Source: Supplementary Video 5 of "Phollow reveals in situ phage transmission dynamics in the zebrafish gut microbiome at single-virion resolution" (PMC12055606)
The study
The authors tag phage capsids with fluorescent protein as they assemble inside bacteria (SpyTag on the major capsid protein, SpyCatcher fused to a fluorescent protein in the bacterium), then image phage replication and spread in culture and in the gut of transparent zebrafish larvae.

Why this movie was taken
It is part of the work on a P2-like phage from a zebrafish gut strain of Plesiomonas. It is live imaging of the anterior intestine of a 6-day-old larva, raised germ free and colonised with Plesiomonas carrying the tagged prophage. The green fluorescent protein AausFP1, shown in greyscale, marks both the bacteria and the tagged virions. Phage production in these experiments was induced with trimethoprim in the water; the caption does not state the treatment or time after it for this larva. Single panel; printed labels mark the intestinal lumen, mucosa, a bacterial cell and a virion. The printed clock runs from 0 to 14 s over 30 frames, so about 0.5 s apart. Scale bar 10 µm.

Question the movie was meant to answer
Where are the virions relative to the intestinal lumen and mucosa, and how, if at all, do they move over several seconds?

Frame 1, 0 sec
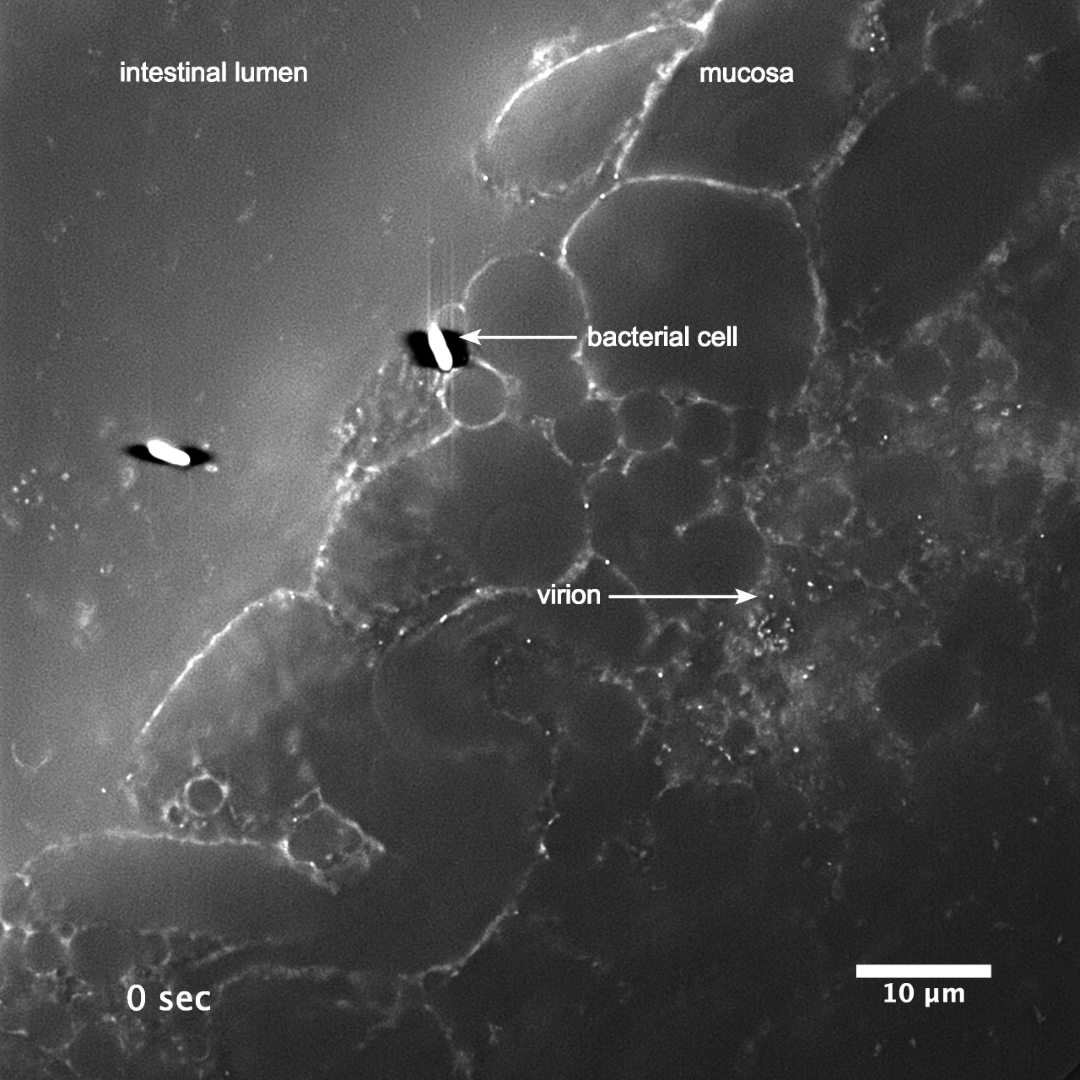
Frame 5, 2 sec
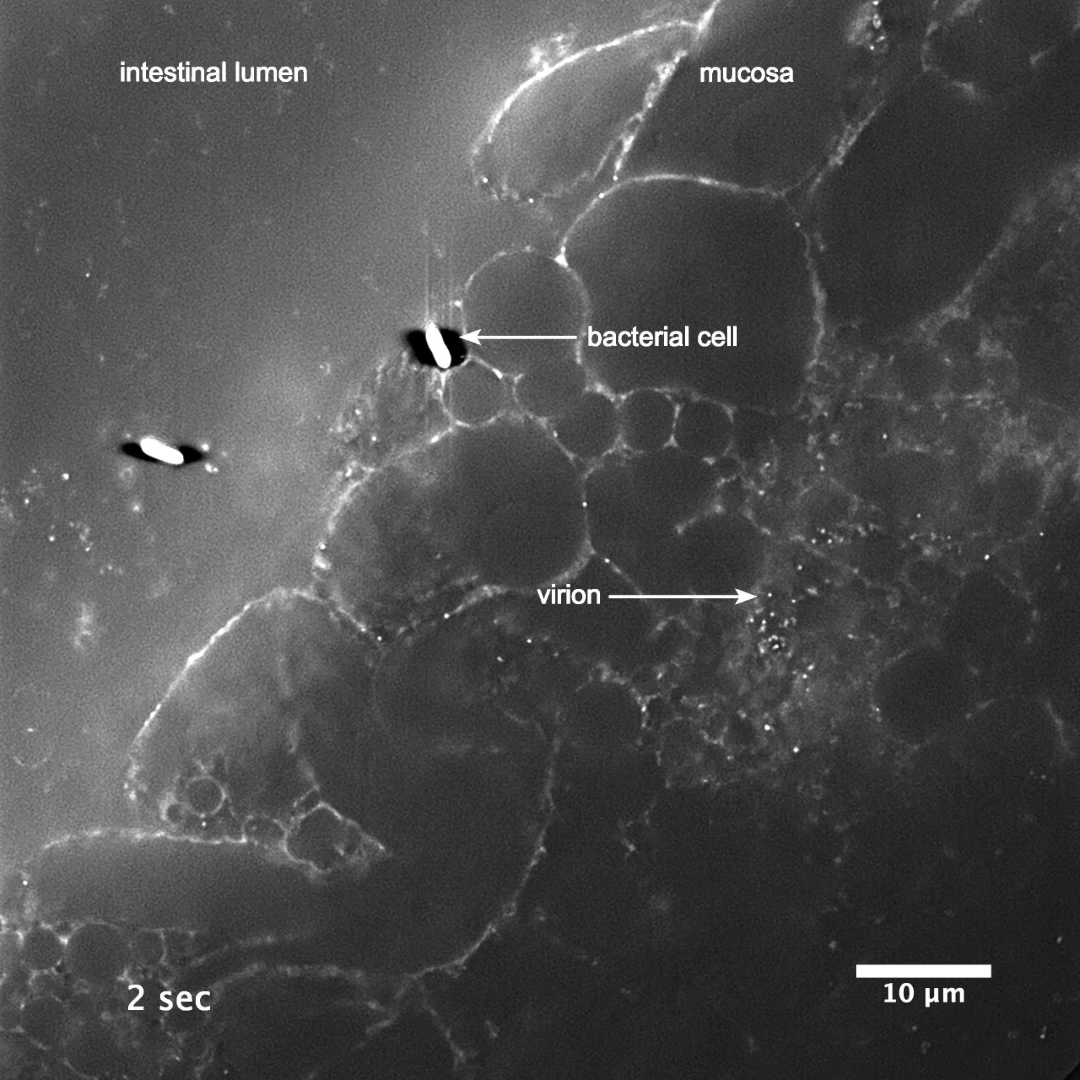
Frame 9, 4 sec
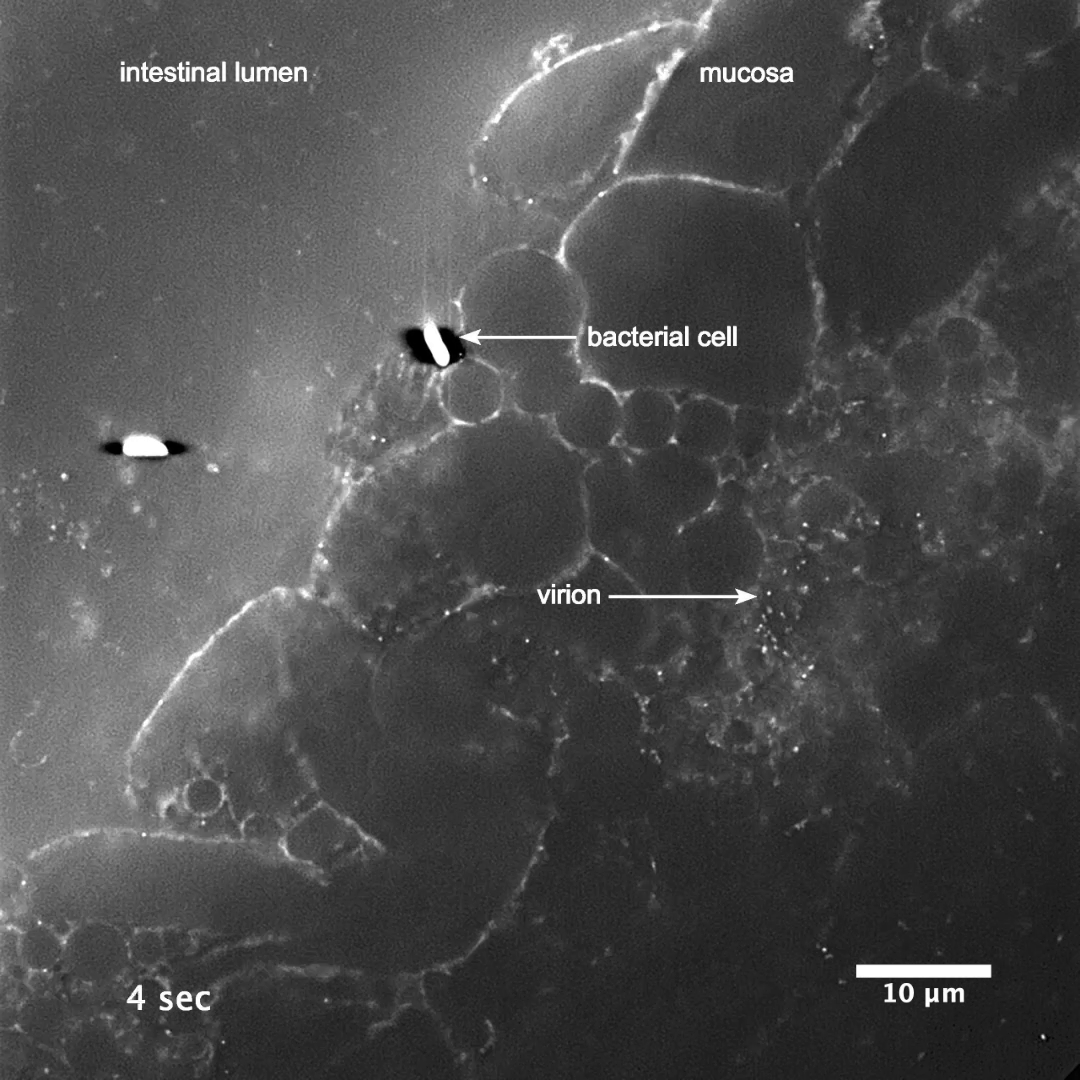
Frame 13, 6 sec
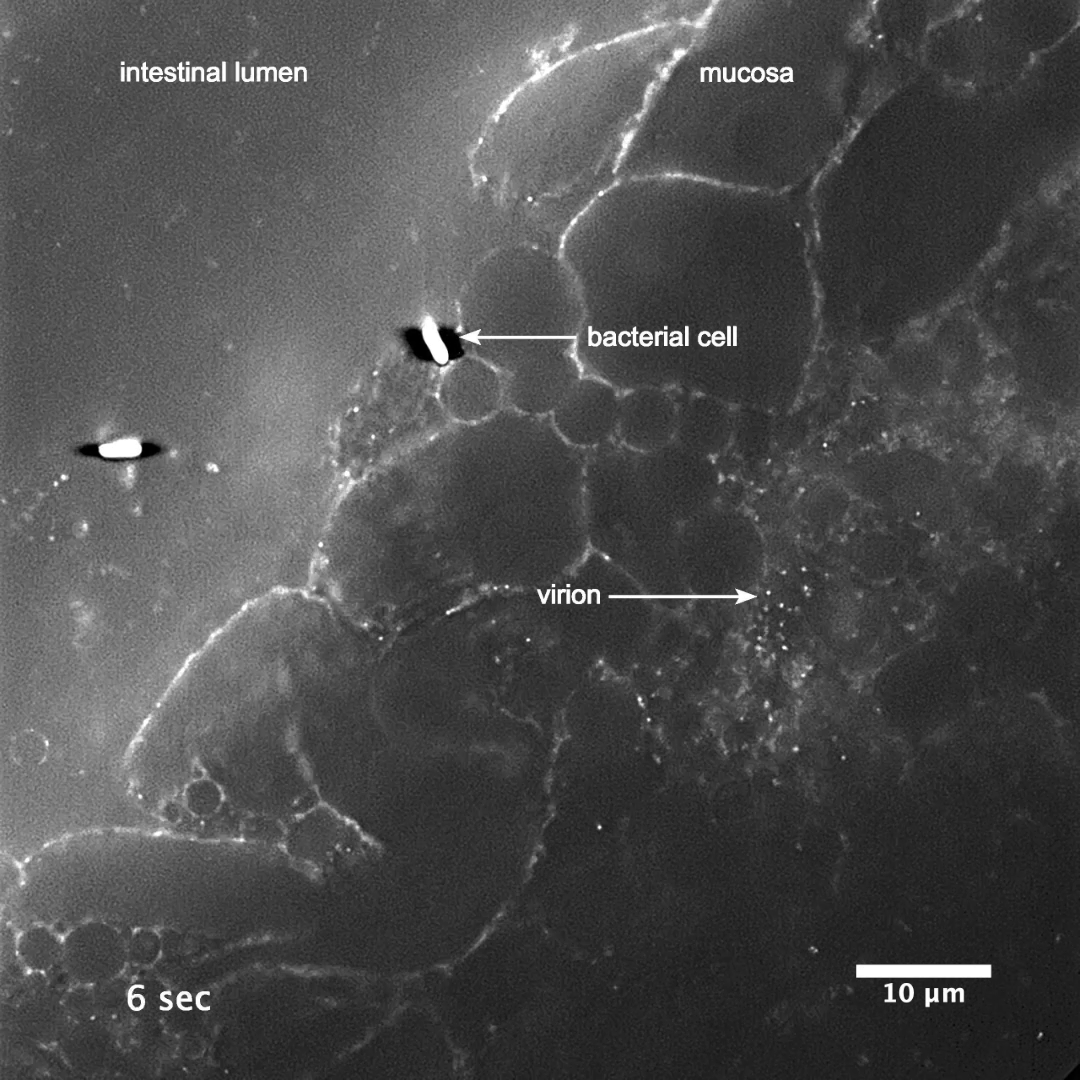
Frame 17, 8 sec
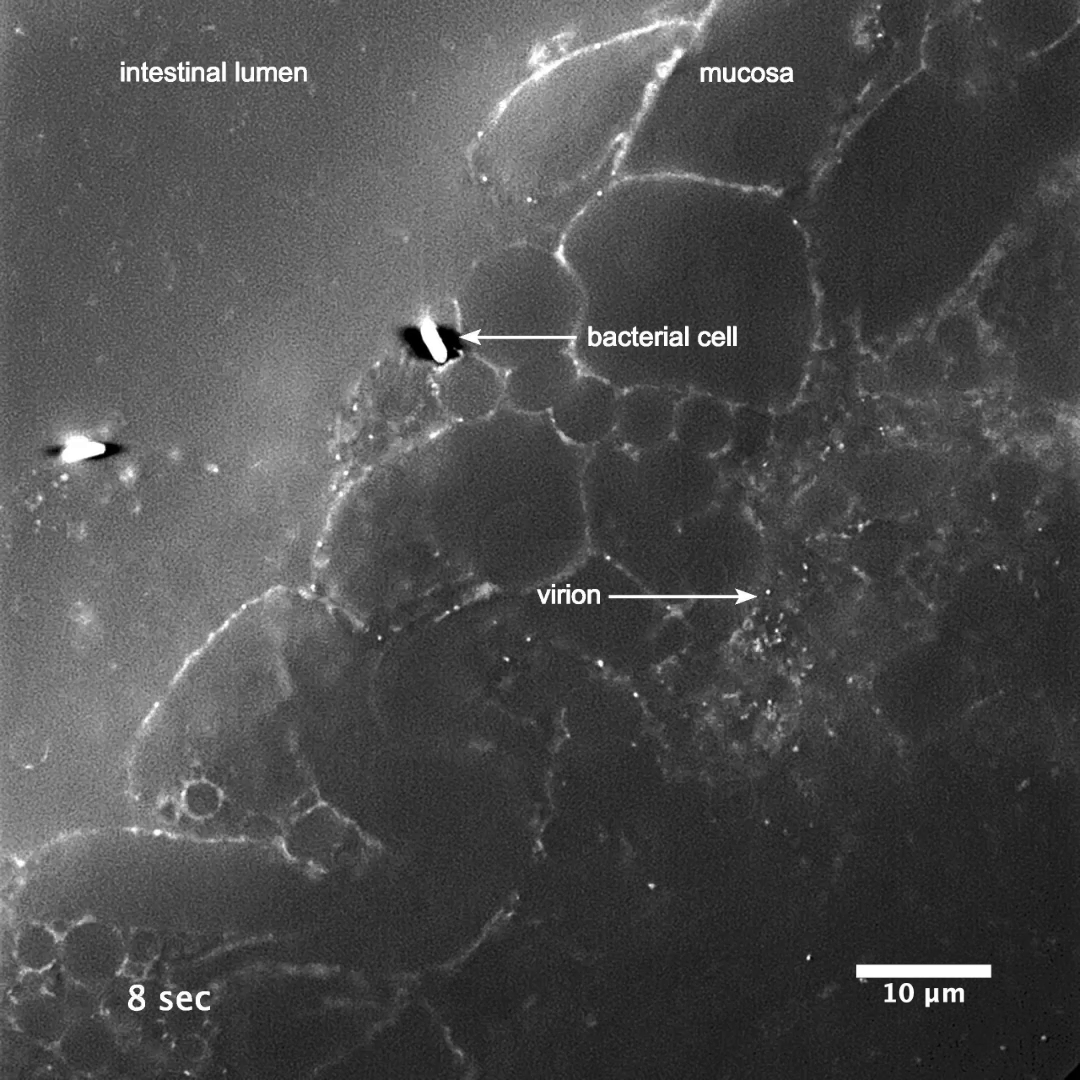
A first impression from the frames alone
The luminal bacterium speeds up almost steadily along a straight path, a pattern that does not fit elastic recoil or random drift. Seen: successive 2 s displacements are about 0.5, 1.3, 1.8, 3 and 3.4 µm, then close to 2 µm/s at exit, all away from the mucosa and with little sideways wander. Established: inertia is negligible at this scale, so speed follows the instantaneous force, flow or thrust. Inference: a steady speed ramp therefore means that the drive rises or the drag falls along the path. A mucus strand that had been stretched and let go would usually slow as it relaxed, so simple recoil fits poorly. Remaining options are recovery of flagellar thrust, decreasing confinement away from the wall, the start of a narrow current, or entry into a faster layer at another depth. The notes record the acceleration but do not use the shape of the curve to separate causes.

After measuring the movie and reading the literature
A gut bacterium slowly speeds up from rest
One bacterium in one clip of a live fish gut set off from rest and sped up about five-fold over ten seconds, moving lengthwise and almost straight past specks that stayed put; what drove it is untested.

What drove this bacterium is untested: the clip has no motility mutant, dead cells, beads or depth information. What is seen concerns one cell, the only free bacterium in the only live gut time series of the paper.

The cell sits still for the first second, then travels left, away from the mucosa, and leaves the image about ten seconds later. Tracking confirms the reader's numbers: 2-s displacements of 0.50, 1.31, 1.70, 3.10 and 3.43 µm, with the trailing pole near 2 µm/s on exit. Constant acceleration of about 0.17 µm/s² describes the whole track better than constant speed, two speeds or relaxing recoil; a ramp that levels off fits equally well. The rise is present while the rod is sharp (frames 3-15). It is not perfectly smooth: there are two jumps, and the centroid hardly accelerates after frame 15, when the cell goes out of focus, although its trailing pole does. The bacterium on the wall drifts slowly and evenly, so stage motion and uneven timing are not the cause.

Several causes can be narrowed. A constant true speed at a changing angle would need 11 µm of depth travel while the rod stayed sharp, and free diffusion would give about 2 µm, not a straight 10 µm. By eye the cell starts about 14 µm from the nearest visible brush border, too far for that wall's own drag to matter; this is inference. Four of four followed landmarks stay put in x, two of them beside the path, which speaks against a current carrying everything in that plane. Flow through an anchored network or at another depth remains possible.

I compared the cell's jitter with rendered rods. Sideways motion suggests restraint of roughly ten-fold or more over water, as in a gel, a channel or under tension. The evidence is mixed: angular jitter is larger and grows late, lengthwise jitter also grows, and late sideways values lie at the noise floor. So jitter cannot decide between rising drive and falling gel drag.

Roughly lengthwise travel fits slow flagellar swimming, and equally being towed by an unseen strand. The reader's argument excludes passive recoil at constant drag, not towing in general.

The paper uses this movie for virions and the passages and figures I opened do not describe bacterial movement. The nearest result is trapping and hopping in hydrogels; swimming in zebrafish guts is reported as much faster and anterior viscosity as only twice the control. I found no seconds-long ramp in the passages read. It is a real, well-measured single event without an assignable cause.

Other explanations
1. TOWED by a mucus strand, thread or pilus whose far end moves out of plane, about 30%. For: lengthwise, straight, neighbours still, leading end leaves focus first. Against: no strand is seen. Only passive recoil at constant drag is excluded.
2. FLOW at another depth or through an anchored network, about 15%. Against: in the in-focus slice the 4 landmarks stay put while the cell already reaches 0.7-1.0 µm/s. Not excluded for flow through a network or for the defocused part. The zero from ensemble correlation is not counted (frame-locked pattern, blank-region lag-10 correlation 0.34).
3. HYDRODYNAMIC DRAG of the visible wall falling with distance, about 2%: by eye the cell starts about 14 µm from the nearest brush border, where the correction is a few per cent (inference, not measured by script; surfaces above or below are unseen). Falling GEL drag is kept inside the main explanation: the jitter evidence is mixed, y falling (0.077 to 0.033 µm) but x rising (0.098 to 0.142 µm) and angle rising, so it neither supports nor excludes it.
4. CONSTANT TRUE SPEED at changing depth angle, about 1%: needs 11.4 µm of depth travel in frames 3-15, while the rod stays sharp at about 44-48 px apparent length.
5. BROWNIAN DRIFT, about 1%: rms 1.9 µm in 9 s in water against a straight 10 µm.
6. LIGHT-TRIGGERED start (motion begins about 1-1.5 s into the clip), about 4%: untestable; the clip may be cropped.
Other, about 2%.

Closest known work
Nearest: PMC6502825 (opened, passages): E. coli in packed hydrogel alternate between traps and directed hops. Same: rest, then directed travel. What is left as new: a several-second gradual rise in speed, in one gut bacterium in a live animal, against intermittent switching.
PMC12205082 (opened, passages): P. putida in agar; mean trapping 2-4 s, then runs. No slow ramp in the passages read.
PMC6609767 (opened, passages): bacteria in mucus, stops at a front, faster return through burrowed tunnels; about 8-10 µm/s.
PMC8478464 (opened, passages): V. cholerae in mucin, 57 µm/s, frequent speed decreases.
PMC13229379 (opened, passages): zebrafish gut, Enterobacter 19 and Vibrio 34 µm/s, mean speeds.
PMC10998401 (opened, passages): E. coli in larval zebrafish gut, slower than in control; anterior viscosity about 2x, which contrasts with the restraint inferred here.
PMC6178617 (opened, section read): seven zebrafish isolates including Plesiomonas ZOR0011 carry flagellar genes and swim in liquid; three named strains, not Plesiomonas, showed no motile cells in vivo. Whether the Phollow strain is ZOR0011 was not checked.
PMC7112236, PMC8514234, PMC8088521 (opened, passages): gut motility, aggregation, mucus penetration; no such track.
PMC8062133 (search abstract only): stator recruitment raises motor speed; a lead.
PMC9300662: not available.

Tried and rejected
Ensemble cross-correlation for flow gave zero but could be forced by a fixed pattern: discarded. Linking of luminal spots gave 0.033 +/- 0.020 µm/s near the lane, opposite to the cell's direction, but links random spots and recovers synthetic shifts only partly: weak support only. A peak-following landmark tracker hopped between spots, replaced by template matching. Wall-patch templates were unreliable. Earlier claim that jitter does not grow with speed is withdrawn: only y fits it; x and angle go the other way.

